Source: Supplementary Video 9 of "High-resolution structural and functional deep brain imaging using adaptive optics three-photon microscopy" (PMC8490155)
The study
The authors built a three-photon microscope (1,300 nm excitation) with a deformable mirror for adaptive optics (AO, correction of optical aberrations) and heartbeat-gated scanning, and tested it in living mice.

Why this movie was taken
It is one of three movies comparing astrocyte calcium recordings without and with AO correction. Astrocytes express the calcium sensor GCaMP6f from a viral vector (astrocyte gfaABC1D promoter; brighter when calcium rises). Mice were lightly anaesthetised (isoflurane) and imaged through a cranial window over visual cortex. The printed depth is 782 µm; the cell is probably a protoplasmic (grey matter) astrocyte in deep cortex, but the caption does not say. Single panel, pseudocoloured by intensity (apparently black/blue low, green, then yellow/white high). The label at top right gives the AO state: 'AO off' in the first frame, 'AO on' in the last. The order of conditions was randomised between recordings. The printed clock runs from 0.00 to 215.35 s over 60 frames; whether there is a gap at the switch is not stated. No scale bar.

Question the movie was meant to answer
How do the recorded image and the astrocyte calcium signals compare between AO off and AO on?

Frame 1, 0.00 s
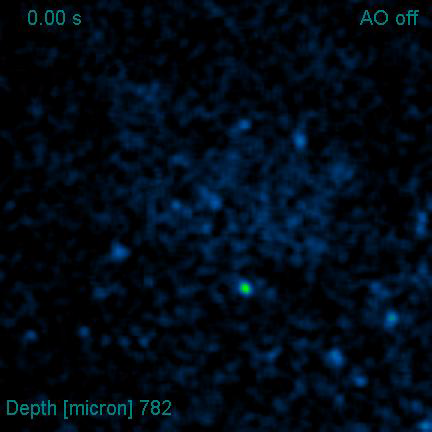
The astrocyte in deep visual cortex, probably a protoplasmic cell, normally carries calcium signals in its soma, its branches and the fine processes that touch synapses and blood vessels. In other work, transmitters such as noradrenaline, glutamate and ATP act on Gq-coupled receptors, and IP3 receptors then release calcium from the endoplasmic reticulum. Smaller local events can also arise from entry through the plasma membrane or release by mitochondria. These signals typically last seconds, so frames about 3.7 s apart should catch slow events but blur or miss brief ones. Isoflurane generally suppresses them.

GCaMP6f is dim across most of the tissue now, with a faint, patchy haze over the middle that probably marks the cell's soma and arbor, though neither has a clear outline. This fits an astrocyte near resting calcium, but low expression or AO-off aberration could look the same, because three-photon signal falls steeply when the focus spreads. One compact spot below the haze is much brighter than the rest; it could be a process with raised calcium, a sensor-rich structure or an autofluorescent granule such as lipofuscin, and only its behaviour over time can help separate these. The experiment tests whether sharpening the focus reveals more of the cell's structure and calcium activity; correction itself should not change its physiology.

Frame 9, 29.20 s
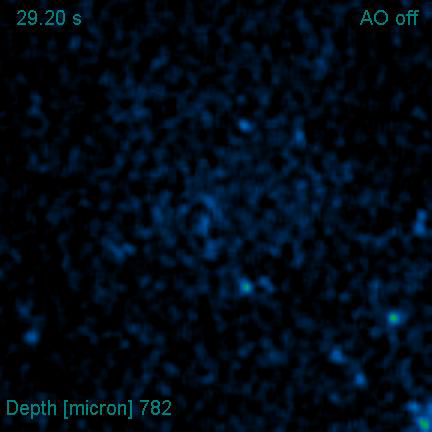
The astrocyte shows no clear calcium event over these 29 s. GCaMP6f over its presumed soma and arbor stays faint and patchy, and looks slightly weaker at the end, but by no more than it varies from frame to frame. No rise builds or spreads through the territory as a slow, IP3-driven release from the endoplasmic reticulum might. The cell could be quiet under isoflurane, but with AO still off, small events in fine processes could be lost in photon noise.

The bright spot below the arbor stays in place, alternately brighter and dimmer with no sustained rise or decay. Its persistence argues against a single brief transient and favours a fixed structure, perhaps a sensor-rich process or a lipofuscin-like granule. Repeated local calcium events remain possible, but photon noise or slight tissue motion through the focus could cause the same flicker. Several weaker spots also recur in place, so they too probably mark lasting structures.

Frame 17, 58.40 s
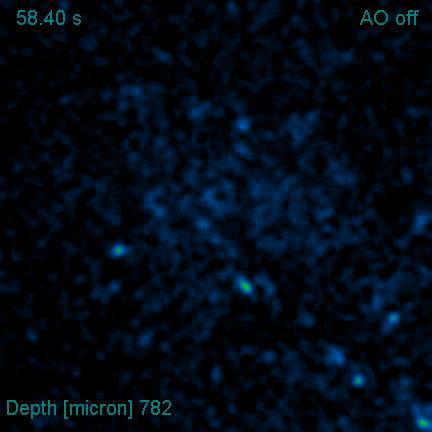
The astrocyte still shows no arbor-wide calcium rise: GCaMP6f over the presumed soma and branches remains a faint haze, with no wave spreading through it. Point-like structures fluctuate instead. A spot inside the arbor brightens at about 40 s, has faded by 44 s and brightens again in the same place at about 55 s, before dimming by 58 s. Another, at the arbor's edge, is bright at about 47 s and again at 58 s.

These spots do not brighten together, which argues against a change in excitation across the whole field. Brief, local calcium transients in processes are possible; in other work, such microdomain events can occur independently of the soma. However, each brightening is about as short as the frame interval, so photon noise or slight axial motion of fixed structures explains them equally well.

The lasting spot below the arbor is still in place, further supporting a stable structure, though its identity remains open.

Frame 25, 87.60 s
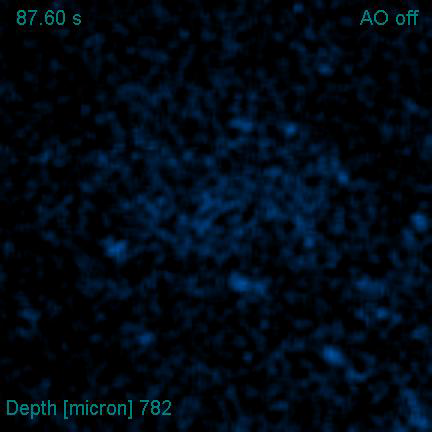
The astrocyte still shows no calcium event across its arbor: GCaMP6f over the presumed soma and branches stays a faint haze, with no rise that builds, spreads or decays. The point-like structures change more. The spot inside the arbor, weak at 58 and 62 s, flashes at about 77 s in the same place and is gone by 84 s. The lasting spot below the arbor dims around 69 to 73 s, brightens with that flash, then fades again.

By 88 s several separated spots are dim and broader while the haze persists. Small fixed structures drifting slightly out of focus would do this, since a diffuse arbor is less sensitive to such shifts, so motion now looks more likely than a shared fall in calcium. It is not the whole explanation: the arbor-edge spot stayed weak at 77 s, when the other two were bright. Photon noise or brief microdomain calcium transients could account for that difference, and the AO-off recording cannot tell them apart.

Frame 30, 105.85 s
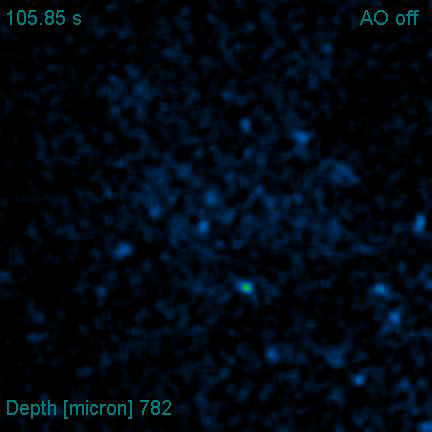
The astrocyte still shows no arbor-wide calcium rise; GCaMP6f over the presumed soma and branches stays faint and patchy. The small structures, however, regain contrast together: by 91 s the lasting spot, the spot inside the arbor and several separate ones are compact again where they had been dim and broad. This supports the earlier idea that tissue motion had carried fixed structures slightly out of focus, and they have now returned.

The spot inside the arbor then remains detectable to 106 s, though its brightness varies. That makes it more likely a lasting structure than a site visible only during brief calcium transients.

The lasting spot brightens further by about 98 s and stays bright, while some other spots fade. Sustained local calcium elevation in a process is possible, but the spot was already bright at the start, and structures at different depths would respond unequally to a small focal shift. A lipofuscin-like granule therefore remains equally plausible.

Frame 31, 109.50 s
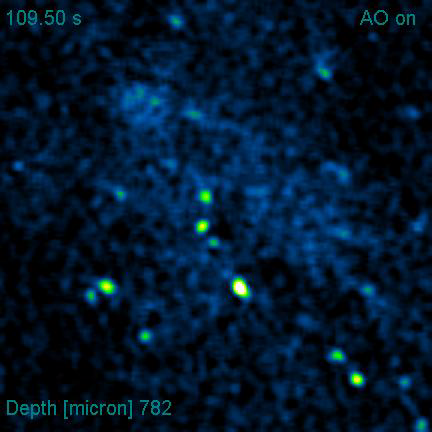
The astrocyte probably has not changed its calcium. AO comes on between these frames, and widely separated structures brighten together, as expected when a tighter focus raises three-photon signal. A coincident calcium rise cannot be excluded from one frame, but nothing here requires it.

Much of the earlier dimness therefore came from aberration rather than resting calcium alone. The lasting spot below the arbor, the spot inside it and a close neighbour stay in place and become far brighter, supporting fixed structures. They gain more than the arbor's haze, as small objects should when focus tightens; sensor-rich processes and lipofuscin-like granules both remain possible. A rounded patch at the upper edge of the arbor also emerges, perhaps a soma or a dense cluster of processes.

Some AO-off spots disappear while others appear, so the sampled plane has probably shifted slightly too. Calcium activity must now be judged against a new AO-on baseline.

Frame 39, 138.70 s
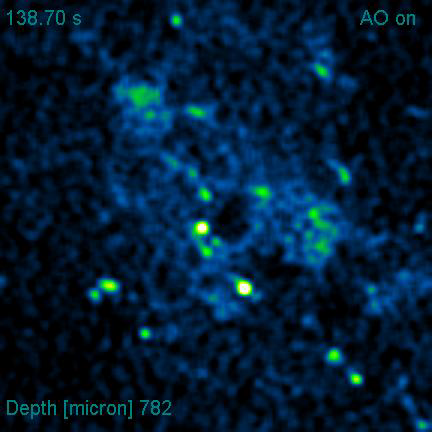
The astrocyte now shows its first strong calcium event, confined to one flank of the presumed arbor. GCaMP6f across fine processes of the lower flank is low until 124 s, more than doubles in displayed brightness by 128 s and peaks near 131 s; about two-thirds of the rise is gone by 139 s. As it fades, the upper flank peaks at about 135 s, so activity passes among neighbouring processes, though no wave crosses the arbor. The separate spots show no matching change, so a field-wide excitation change or large focal shift is unlikely.

An elongated process beside the lasting spot brightened earlier, by 117 s, and faded over the next 20 s. This could be a smaller local event, but several spots also fluctuated then, so a focal plane still settling after the switch could explain it.

A rise within one frame interval that lasts about 10 s fits slow astrocyte signalling; IP3-driven release from the endoplasmic reticulum and calcium entry are both possible. A more distant outer patch also peaks at 135 s. The rounded upper patch brightens more gradually, so coordination is uncertain.

Sharper processes now border a dark, rounded gap, perhaps a neuronal soma or vessel lacking sensor. AO makes this event easier to detect, but cannot show that similar events occurred while it was off.

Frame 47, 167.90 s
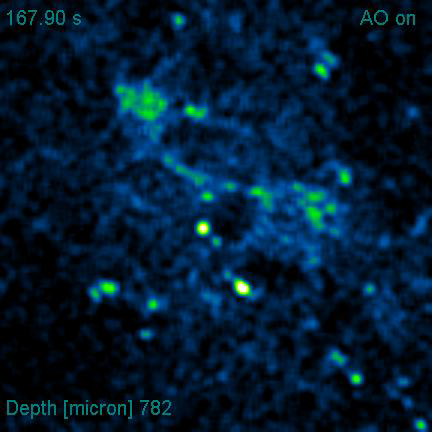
The astrocyte ends its first flank event and then signals again in a neighbouring part of the same flank. GCaMP6f in the lower flank is back near its starting level by about 142 to 146 s and stays there, while the upper flank fades more slowly, until about 157 s; the whole event therefore lasted roughly 20 to 25 s. A short streak in the upper flank brightens at 161 s, and by 164 s this process and the one leading past the dark gap are strong, weakening by 168 s.

The site that led the first event does not take part, although the upper flank had joined that event late. This suggests adjacent microdomains that can fire separately, rather than one site firing twice. Partly emptied stores in the lower flank could keep it silent, but local input reaching only one process would do the same. The lasting spots barely change across this second rise, which argues against a large focal shift.

The rounded upper patch behaves differently: it is brightest near 150 s, in the lull between the flank events, and shows no peak at 164 s. It is probably a sensor-rich soma or process cluster whose slow changes are not tied to the flank. A thin branch now runs from it along the gap toward the flank, suggesting that they belong to one cell, although the rise does not visibly travel between them. Its varying visibility could reflect calcium or slight axial motion.

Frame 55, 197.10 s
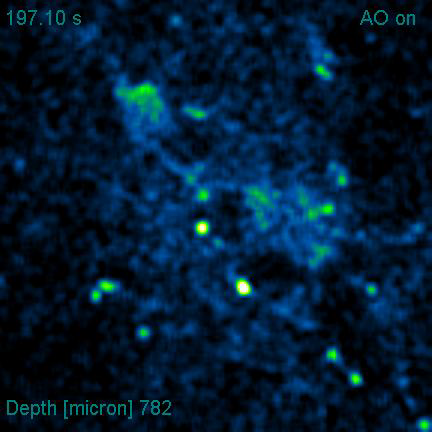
The astrocyte now produces its brightest and most sharply localised calcium event so far, in the process at the junction of the dark gap and the flank. GCaMP6f there is modest at 172 s, roughly triples in displayed brightness by 175 s, is already falling at 179 s, has lost most of its rise by 183 s and is back to its starting level by 186 s. At the 175 s peak the upper flank, the gap's border and a short stretch of the branch toward the rounded patch brighten as well, so calcium may spread a short way from the junction. The rise fits within one frame interval, so its starting point is hidden.

The lasting spots and the rounded patch show no matching rise, so this is a local calcium transient rather than a field-wide brightness change. IP3-driven release would fit, as would calcium entry. The lower flank stays near its resting level at the peak, so the active site has again shifted among neighbouring processes.

By 193 to 197 s, signal is modestly stronger along the gap's border and in the lower flank. This could be separate microdomains taking turns, but the steps are small enough for slight axial motion to contribute.

The rounded patch brightens at 193 s without a matching peak at the junction, so any somatic calcium change appears only loosely coupled to it. The thin branch now reaches almost continuously to the flank, strengthening the case for one cell.

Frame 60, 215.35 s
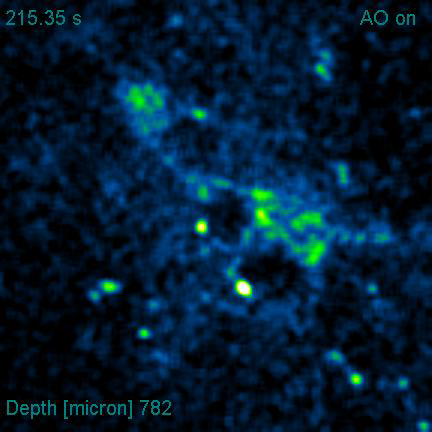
The astrocyte ends the recording in another calcium rise on the flank, which builds more gradually and recruits more of the flank than the last one. At 201 s GCaMP6f there is modest; by 204 s the junction beside the dark gap and the adjoining upper flank brighten together. The lower flank joins by 208 s, the gap's border is strongest by 212 s, and most of the flank, including the lower part that led the first event, is bright by 215 s. The rounded patch brightens only slightly and falls back before the end, and the lasting spots show no matching climb, so this is probably local calcium. Release from stores recruiting neighbouring sites would fit, but the order is too patchy to prove a spreading wave, and the movie stops before any decay.

The microdomains that had mostly signalled one at a time are now active together. This could mean a stronger or more widespread input, or chance overlap; one event cannot tell them apart.

Fine processes now border a second dark gap, and a beaded one leads outward from the flank, as expected if the astrocyte wraps neighbouring cell bodies or vessels.

With AO on, repeated local events lasting seconds to tens of seconds become resolvable. Because AO-off came first in this single recording, their apparent absence then could reflect poorer detection or genuine quiet.

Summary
Astrocytes signal through calcium rather than action potentials. In other work, transmitters trigger IP3-driven release from the endoplasmic reticulum, while calcium entry and mitochondrial release contribute to small local events (PMC8533159). Deep cortical astrocytes show such microdomain events even in anaesthetised mice (PMC12102176). Here, GCaMP6f showed no convincing rise in the presumed arbor from 0 to 106 s with AO off. Compact spots flickered in place, probably through noise or slight motion, and the whole field dimmed by about a tenth, more like bleaching or drift than calcium.

At 109.5 s, AO came on and many fixed structures brightened together, more plausibly through a tighter focus than a calcium rise. A process beside the lasting spot brightened by 117 s, a less certain event. The lower flank then raised calcium at 128 to 131 s and the upper flank at 135 s, fading by about 157 s. The upper flank alone rose again at 164 s. A junction process gave the brightest event at 175 s and was back to its starting level by 186 s. A broader rise from 204 s recruited most of the flank by the end at 215 s. The lasting spots did not follow these changes, which supports local signalling, through store release or calcium entry. No wave demonstrably crossed the arbor. A thin branch links the flank to a rounded patch, possibly the soma.

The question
The movie answers this partly. It answers clearly for structure: with AO off (0.00, 58.40 s) the cell is a faint haze with a few spots, whereas with AO on (109.50 s) bright spots shared by both halves gain roughly three- to fivefold and the haze two- to threefold. By 167.90 and 215.35 s a thin branch, fine processes and dark gaps are resolved. Some spots differ across the switch, so a small plane shift may contribute.

For calcium, AO-on frames from 128 s show repeated local rises lasting seconds to tens of seconds, with none convincing before. A rise like the first flank event, nearly threefold in displayed brightness, would have stood out from AO-off noise unless blur diluted it about fivefold or more. Smaller or thinner events could easily have been missed, so both poorer detection and real quiet remain possible.

The companion recordings help. In Supplementary Video 10, where AO came first, a cell body brightens strongly by about 100 s, drops at the switch and stays flat with AO off for 175 s, so AO-off coming first cannot alone explain the contrast. In Supplementary Video 8, with AO off, a cell body fades about fourfold over 150 s and begins to rise just before AO comes on. Large somatic changes are thus visible without AO, and brightening at a switch need not be optical alone. Repeated alternation of AO in one cell would separate the two.

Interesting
The flank signals repeatedly (128 to 135, 164, 175 and 204 to 215 s), from different sites each time, while the brightness of the presumed soma does not track it. The flank may hold several semi-independent calcium domains, perhaps driven by nearby synapses. Confidence in local events is good, in their cause low. Faster volumetric imaging with a calcium-insensitive marker, in normal and IP3R2-knockout mice, would test this.

Active processes border two dark gaps. These could be neuronal cell bodies or vessels, so calcium might reflect neuronal activity or vascular contact. The gaps are fairly certain, their identity unknown. A vascular dye and a neuronal label would identify them; imaging neuronal activity or vessel diameter alongside would test coupling.

Several compact spots stay in place and do not follow the flank, although the brightest reaches the top of the display scale, which could hide small changes. A similar bright body in Supplementary Video 8 changes far less than the cell body beside it, which fades about fourfold. They may be lipofuscin-like granules or sensor-rich process swellings. Their stability is likely, their identity open. Imaging a second emission band, uninfected tissue and post-mortem histology would distinguish them.

